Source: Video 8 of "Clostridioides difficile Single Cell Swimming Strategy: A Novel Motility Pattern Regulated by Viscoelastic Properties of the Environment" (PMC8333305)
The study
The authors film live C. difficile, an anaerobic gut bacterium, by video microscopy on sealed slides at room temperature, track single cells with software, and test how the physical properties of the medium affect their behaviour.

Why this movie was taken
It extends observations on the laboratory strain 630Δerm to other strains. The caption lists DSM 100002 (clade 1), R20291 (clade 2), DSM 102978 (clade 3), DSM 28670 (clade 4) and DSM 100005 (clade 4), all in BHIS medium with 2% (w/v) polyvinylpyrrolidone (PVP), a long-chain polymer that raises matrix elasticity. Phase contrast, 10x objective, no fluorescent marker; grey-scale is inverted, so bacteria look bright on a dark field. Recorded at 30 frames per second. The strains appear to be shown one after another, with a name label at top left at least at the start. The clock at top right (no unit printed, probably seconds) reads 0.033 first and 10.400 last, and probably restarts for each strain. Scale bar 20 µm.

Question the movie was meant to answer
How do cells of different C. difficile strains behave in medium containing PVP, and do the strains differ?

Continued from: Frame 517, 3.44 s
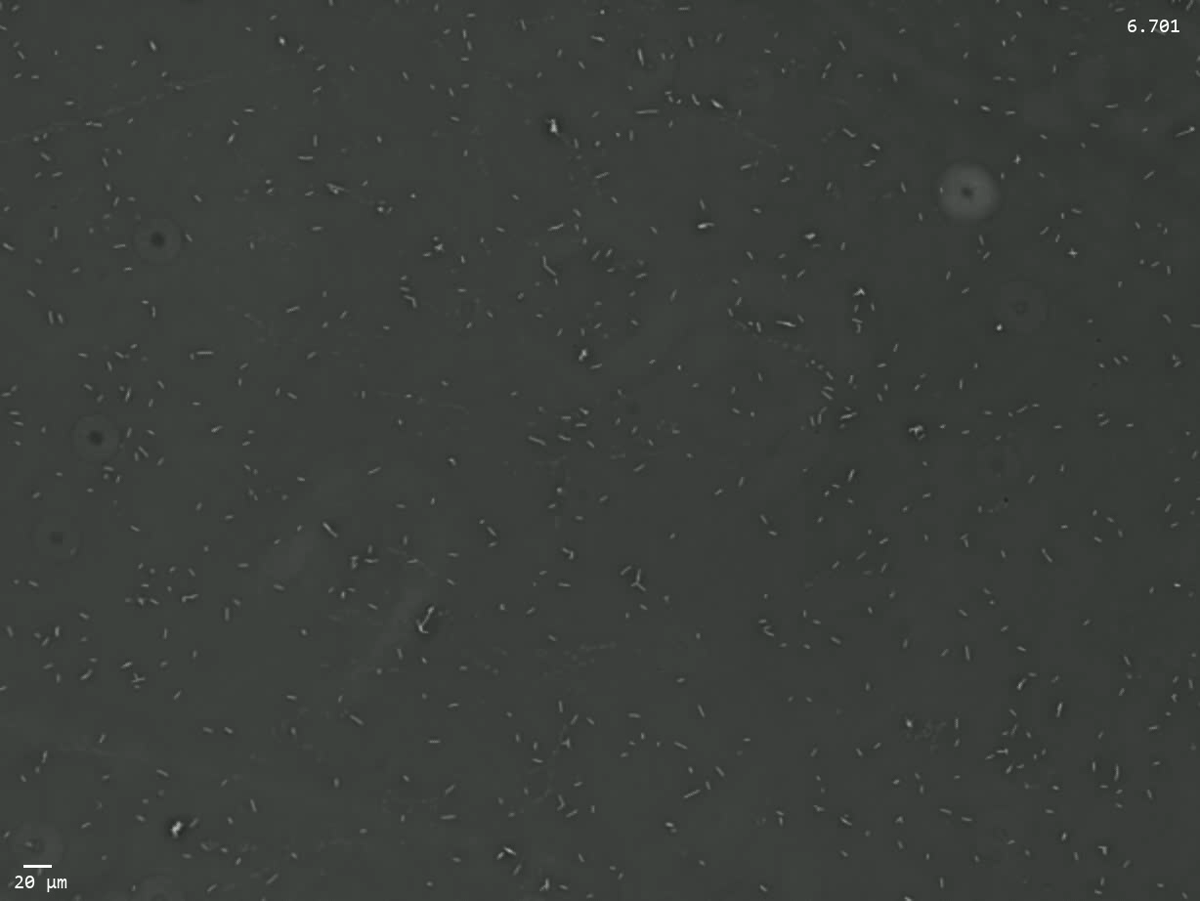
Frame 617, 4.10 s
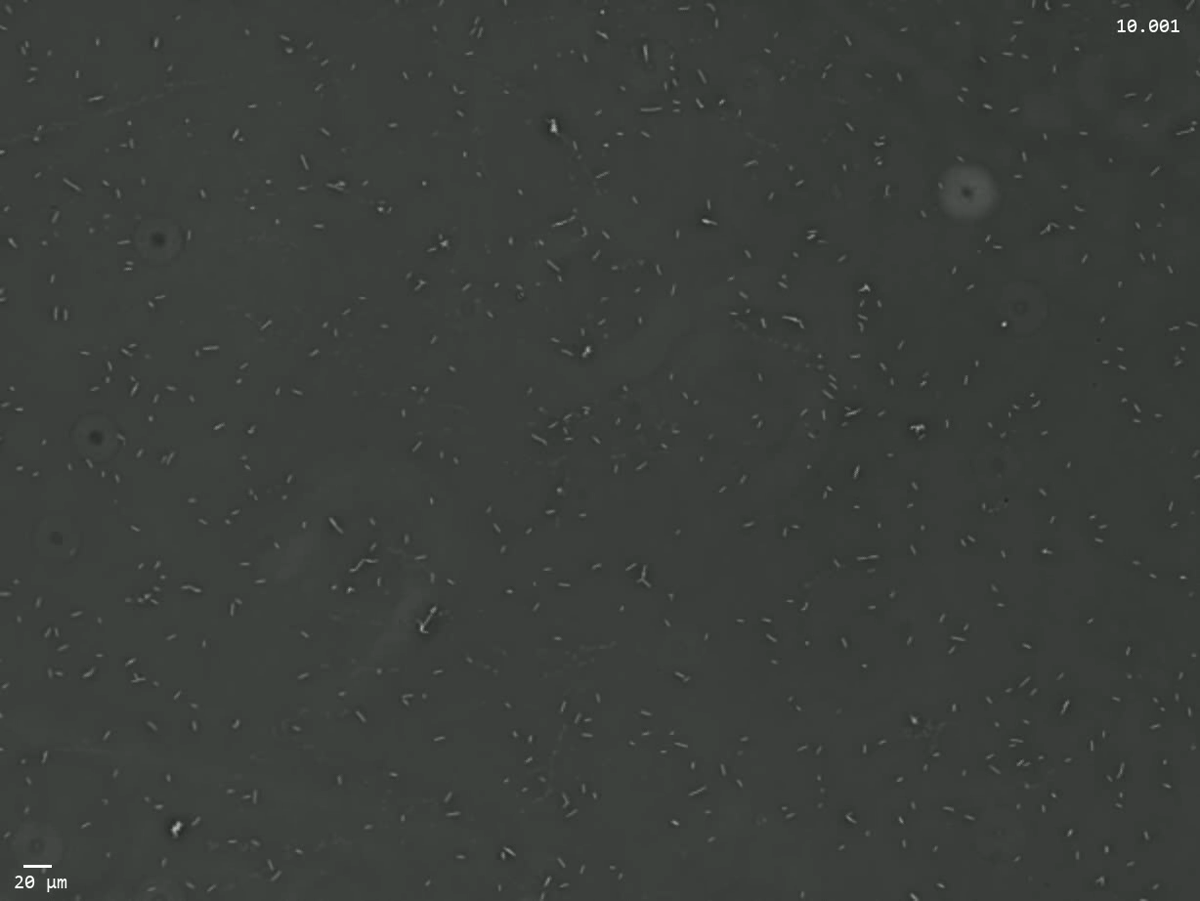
R20291 keeps about half of its cells swimming through 10 s of its clock, each along its own axis and in all directions. More than a dozen rods travel some 15–25 µm over 3.3 s against the shared creep of about 2 µm, so flow cannot be carrying them, and the fastest gain over 40 µm. Thermal motion would not keep such headings; flagellar thrust is the likely cause.

Most swimmers still interrupt their progress with reversals, about 0.4 per second over the whole recording, running forward for 1–2 s and then backward. Turning points are not always straight reversals: many rods come back at an angle, and this zigzag lets a cell sample new directions without a long tumble.

Nearby, a loose group of rods keeps changing arrangement and ends as a bent, chain-like row, which may be a passing encounter or the start of adhesion. Elsewhere, a parallel pair and an end-to-end pair move intact with the drift while a few clumps stay fixed, so swimming and non-swimming cells continue side by side.

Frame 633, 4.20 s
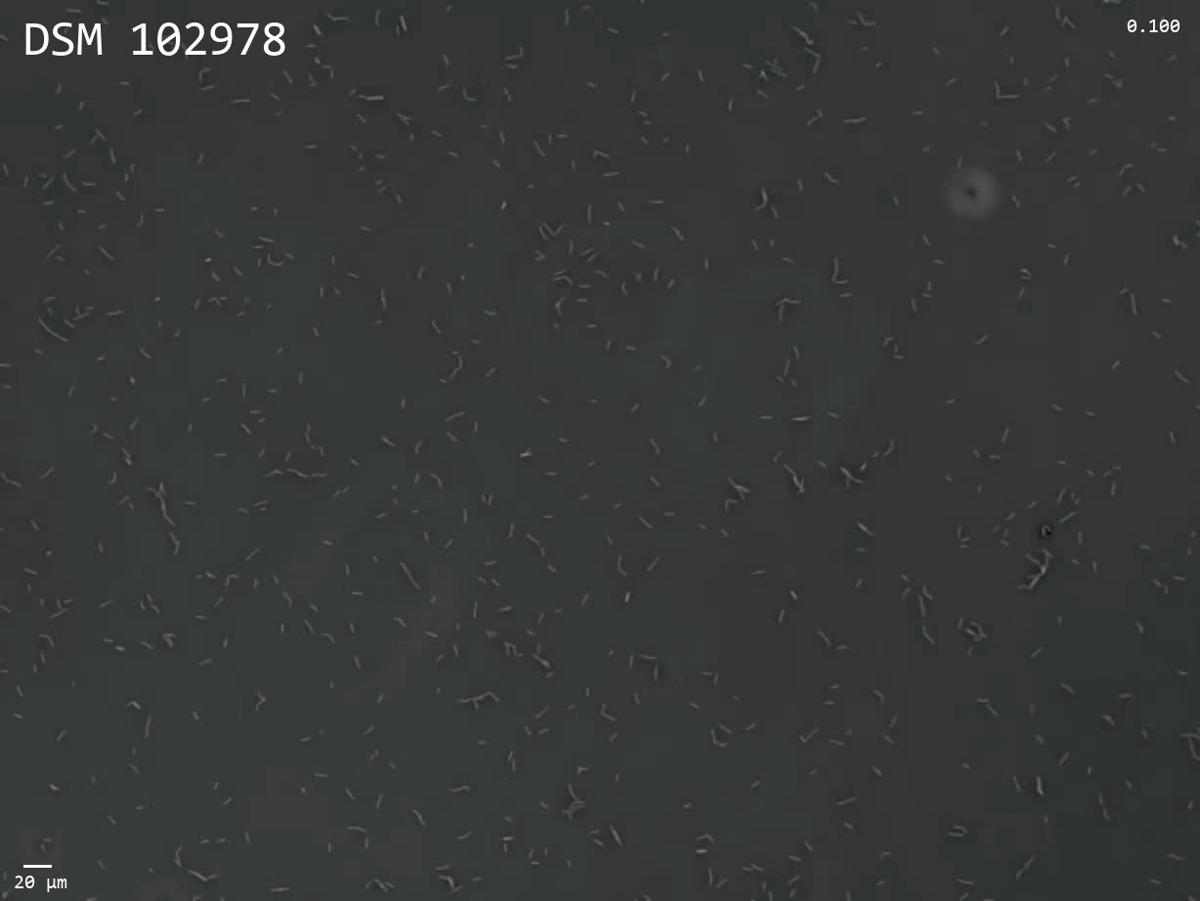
DSM 102978 (clade 3) now replaces R20291, whose swimmers are still advancing as their recording fades: about a third of its rods move more than 2 µm in 0.3 s.

DSM 102978 is organised differently again. Most cells are still separate rods lying in all directions, but many are joined end to end into kinked pairs and short chains, the longest unbroken ones about 35–40 µm, and a few form small branched clumps. End-to-end joining suggests that some daughters stay attached after division because septal wall is split late, with kinks forming where cells meet. In other *C. difficile* work, the phase-variable CmrRST regulators promote elongation and chaining (PMC6837544), but their role here is a guess. Pole-to-pole sticking could look the same.

Similar kinked pairs and short chains appear when the paper films this strain without PVP (Supplementary Movie 1), so they probably belong to the strain or culture and are not made by the polymer. The rods and chains barely move in about 0.1 s, too short to judge motility.

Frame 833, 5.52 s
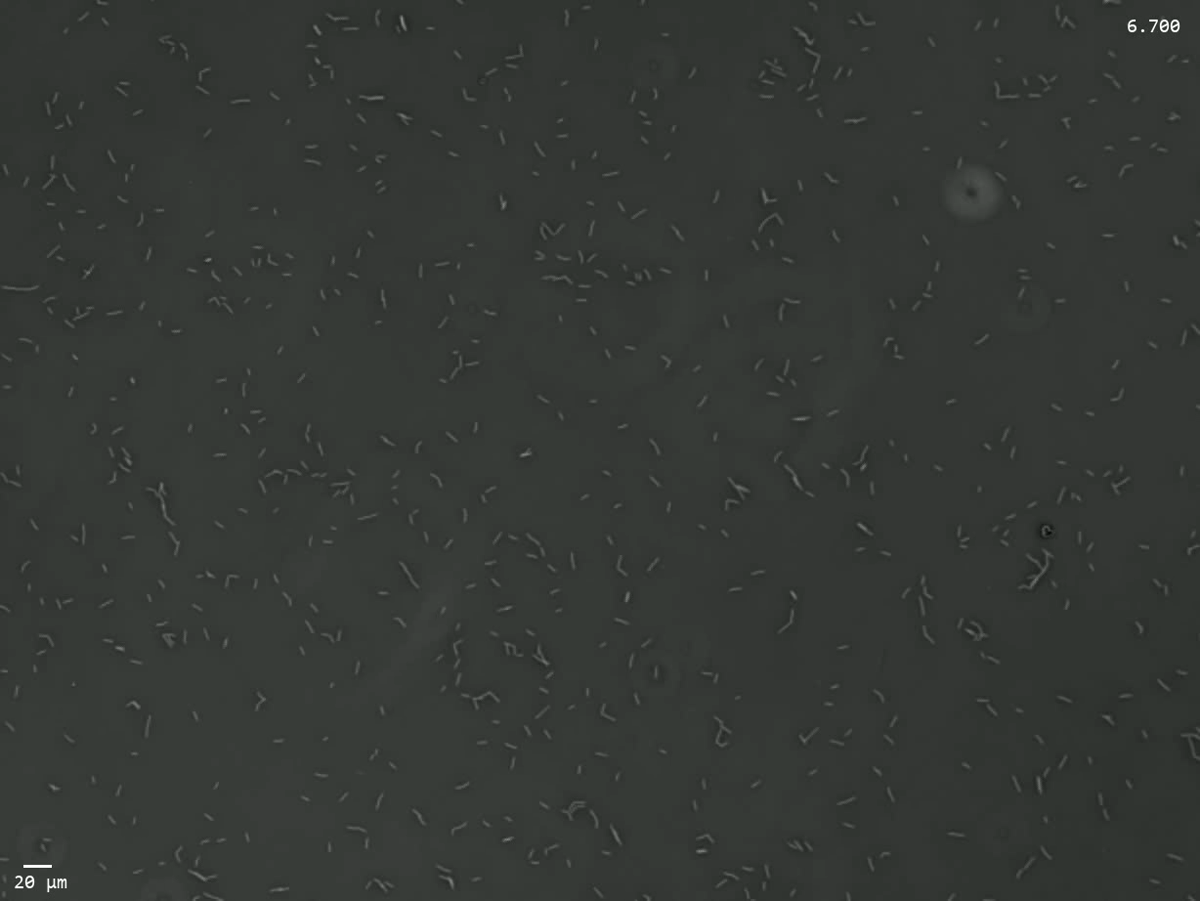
DSM 102978 divides into anchored cells and fast reversing swimmers. Over 6.6 s of its clock, more than half of the rods, kinked chains and branched clumps keep both place and angle to within half a micrometre, with too little jiggle for free cells, so they are probably stuck to the glass. Between them, about 28% of the single rods and short pairs (140 of 508) swim at roughly 11 µm/s along their long axis. More than nine in ten of these reverse, after runs of about 1.5 s, coming back within some 25° of the line they came from; many trace flat zigzags or arcs and end near where they began. With anchored neighbours showing no drift, flagellar thrust with motor switching explains this, and flow does not.

A kinked pair beside a fixed bent one shows what an end-to-end join can bear. It slides away as one body for about 3 s, backs up past its old neighbour without stopping, and carries on the other way, keeping its kink. The two cells are therefore truly joined, most likely as daughters not yet split, and swim as a unit. Other contacts are brief: single rods pass through nearby groups within a second and leave.

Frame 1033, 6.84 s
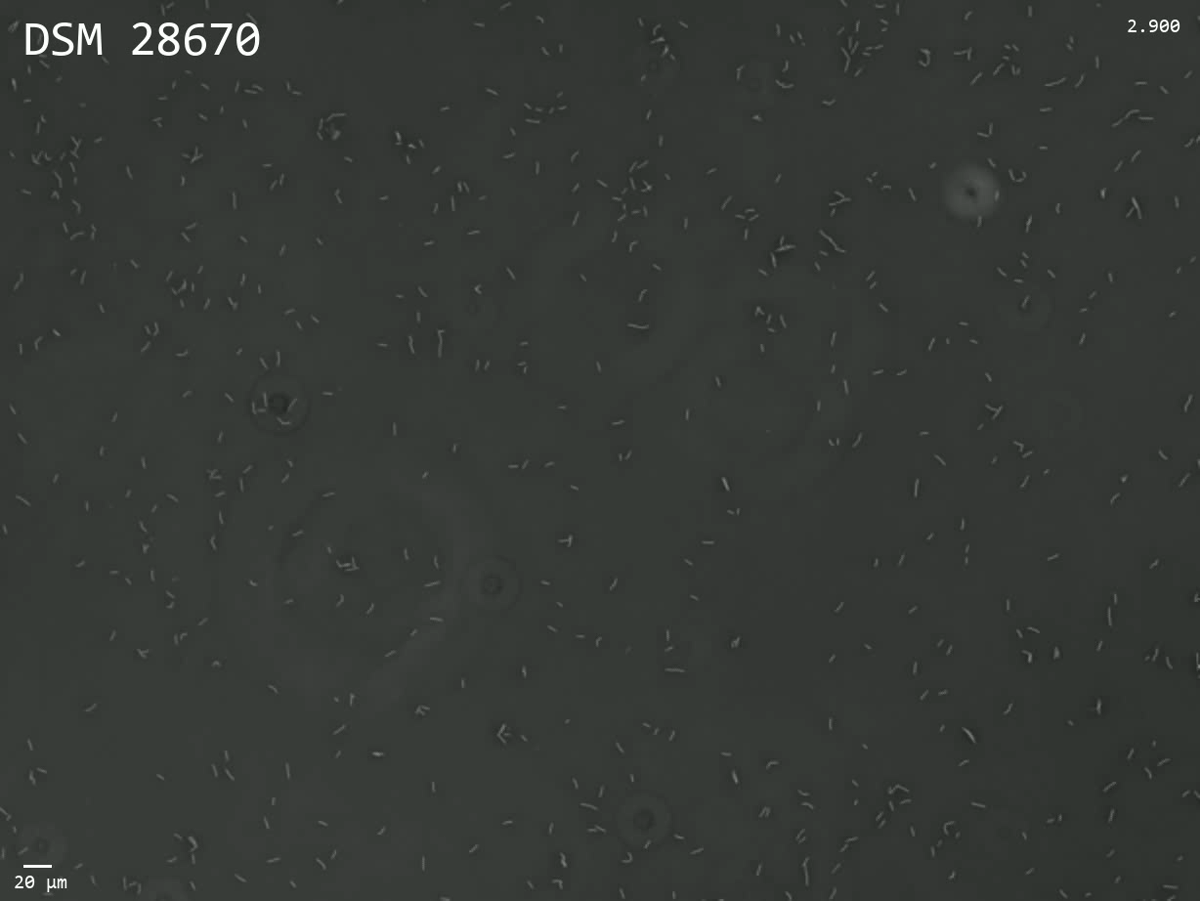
DSM 102978 stays a mix of anchored and swimming cells to 10 s of its clock, with about 30% of its rods still swimming and most others fixed. The row of rods, a V-shaped pair and several bent clumps keep their place. One small rod noses down against the end of the row, lies against it for about a second and slips off sideways; another runs into a fixed clump, passes along it and leaves. These are collisions that end without lasting adhesion, so they do not explain how the chains formed, and late splitting of daughters remains the better guess.

DSM 28670 (clade 4) then takes over, mostly as single rods with few pairs and no long chains, so its cells appear less adherent to each other. From 0.2 to 2.9 s over nine in ten of its cells keep place and angle to within half a micrometre, without shared drift, probably because they are stuck to the glass. About 3% (17 of 507) do swim. One long rod runs smoothly past its immobile neighbours at about 12 µm/s without reversing, so this strain has cells with working motors in the same medium.

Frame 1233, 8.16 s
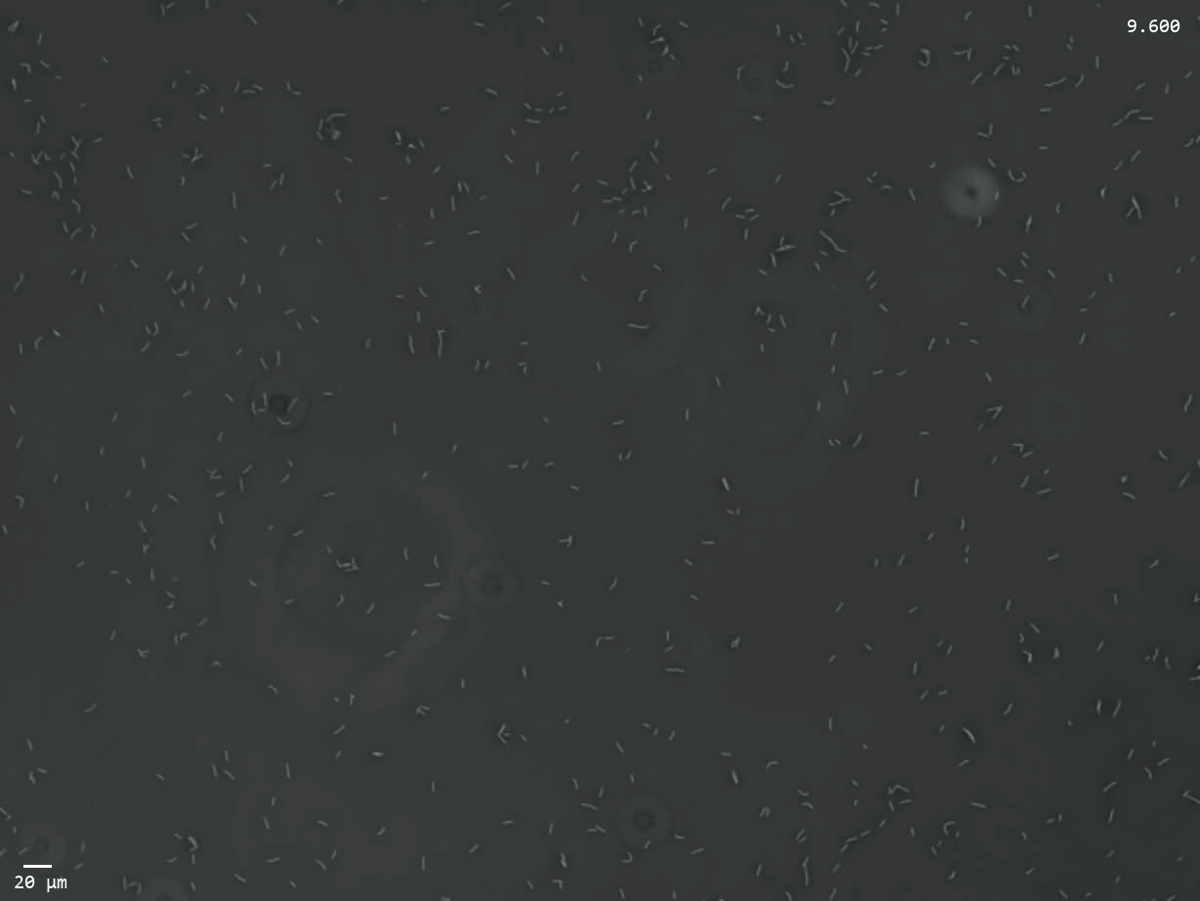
DSM 28670 is a largely immobile population with a small swimming minority. Through 9.6 s of its clock, about nine in ten rods, pairs and small clumps keep both place and angle to within half a micrometre. Free rods a few micrometres long should drift and rotate perceptibly in that time, so adhesion to the glass explains them better than idle motors alone.

About 3% of the free rods (15 of 499) swim, at around 8 µm/s. Most of them reverse after one or two seconds and come straight back along their line, but one long rod keeps running for over 60 µm and leaves the area.

Near one fixed group, a wedge-shaped pair comes apart and re-forms. One of its rods pulls away from about 4.6 s, swings toward a right angle, stands clear of its partner by 5.4–8 s, then turns back into contact by about 9.4 s. It can be followed throughout, so it is the same cell and not a substitute. It moves only a few micrometres, as if loosely held, with flagellar torque or thermal rotation turning it.

Attached cells may still have working motors, so this does not measure how many can swim.

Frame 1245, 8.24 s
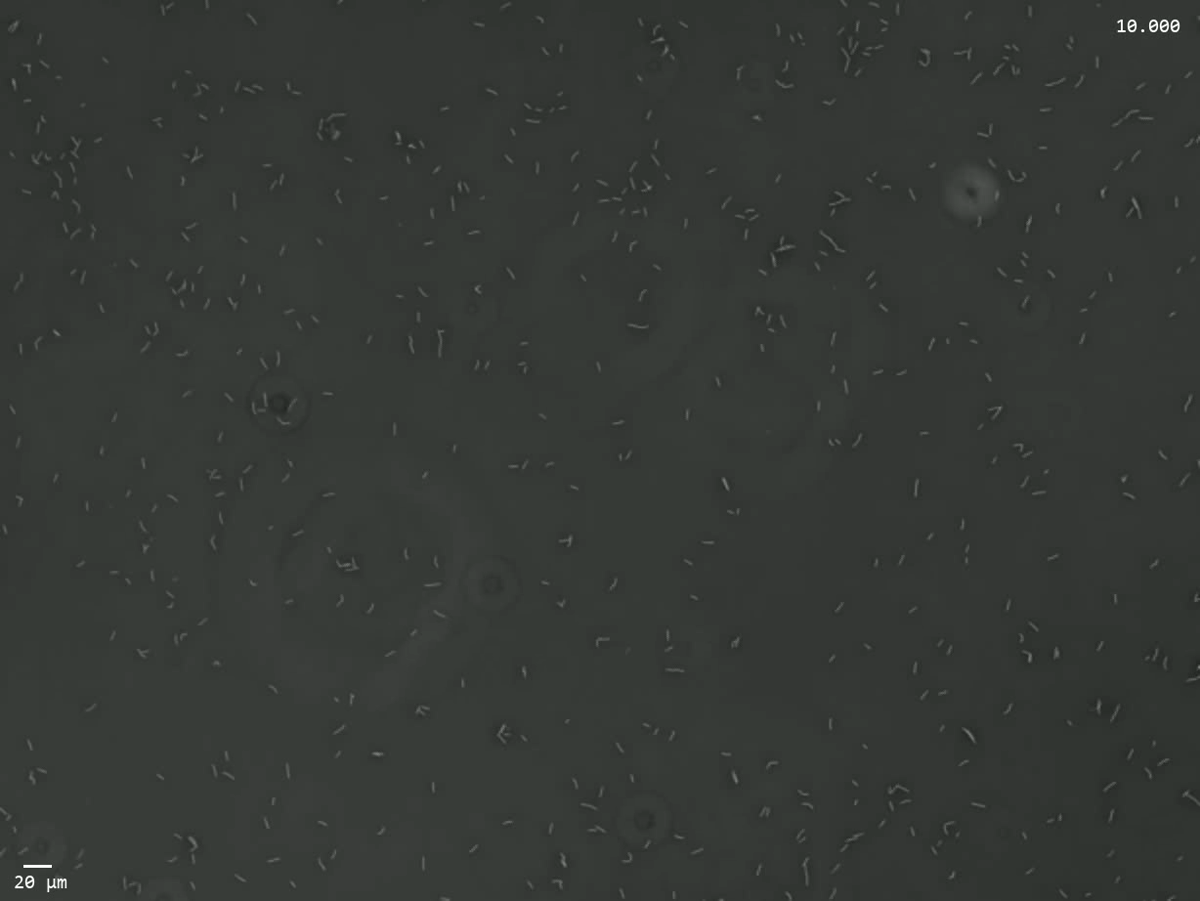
DSM 28670 stays essentially still from 9.6 to 10.0 s of its clock. Single rods, pairs and small clumps keep their places and angles at each 0.1 s step, with only about ten of some 500 cells across the field advancing 2.5–5 µm, the pace of a cell swimming at 6–12 µm/s. For the rest, quick back-and-forth shuttling of several micrometres should also have shown at this spacing, so hidden reversals do not explain their stillness. Attachment to the glass remains likelier, although 0.4 s alone is too short to rule out slow thermal drift.

The wedge-shaped pair, closed again, holds its shape with neither rod withdrawing, so the contact that broke and re-formed over the previous seconds is for now at rest.

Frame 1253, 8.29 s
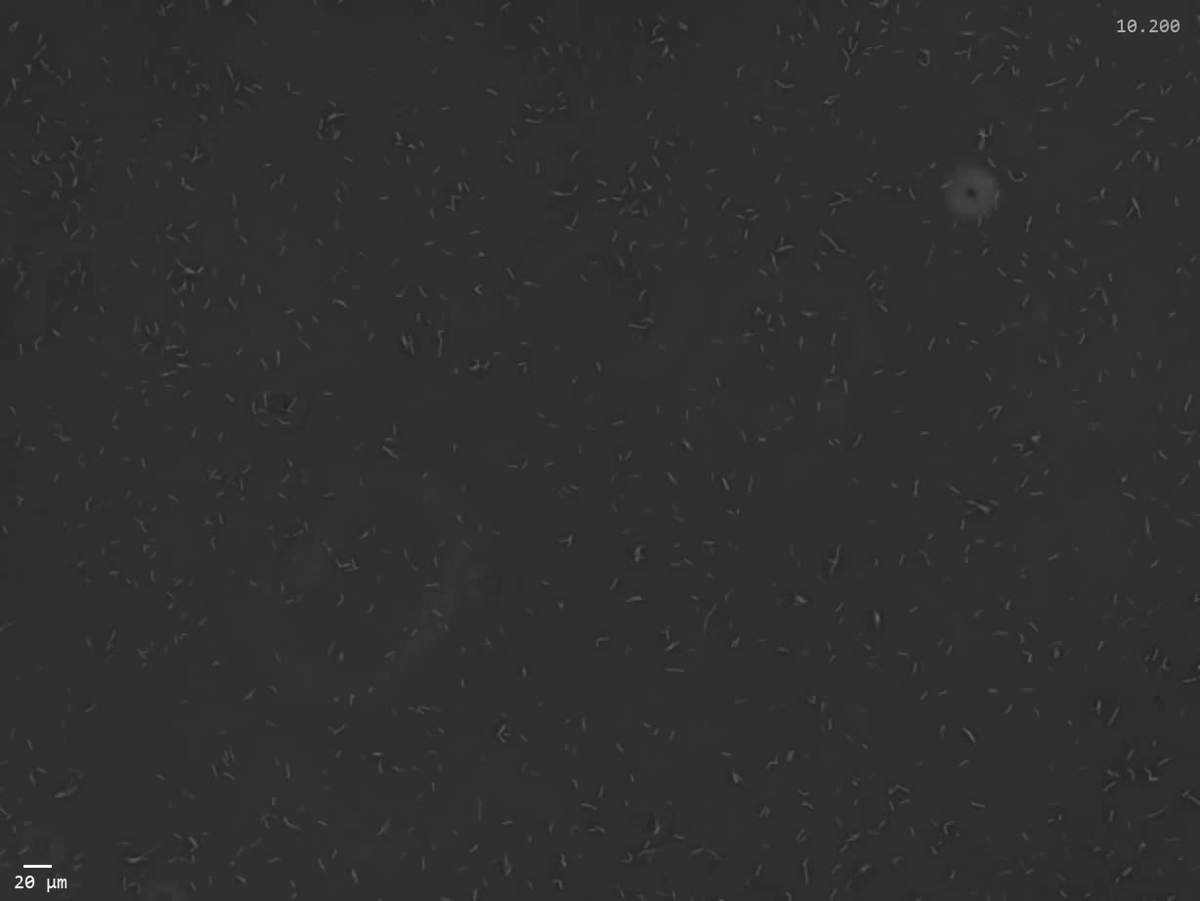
DSM 28670 gives no new sign of swimming over this 0.2 s of its clock: the bent clumps, pairs and single rods that can still be followed keep their places and angles as its recording fades. The extra rods appear across the whole field at once, between cells that stay put, so they belong to the next strain dissolving in, not to cells dividing or swimming into focus. By caption order this is DSM 100005.

The newcomers look mostly like single rods, with some pairs and a few loose, compact groups of several cells. I see no large branched network or long chain among them. If the caption order holds, this strain shares clade 4 with DSM 28670, so a similarly dispersed arrangement could reflect shared surface traits. Two strains cannot establish that, and culture age or handling could produce the same likeness. Whether the newcomers swim is still untested, because overlapping populations and a fraction of a second give no reliable tracks.

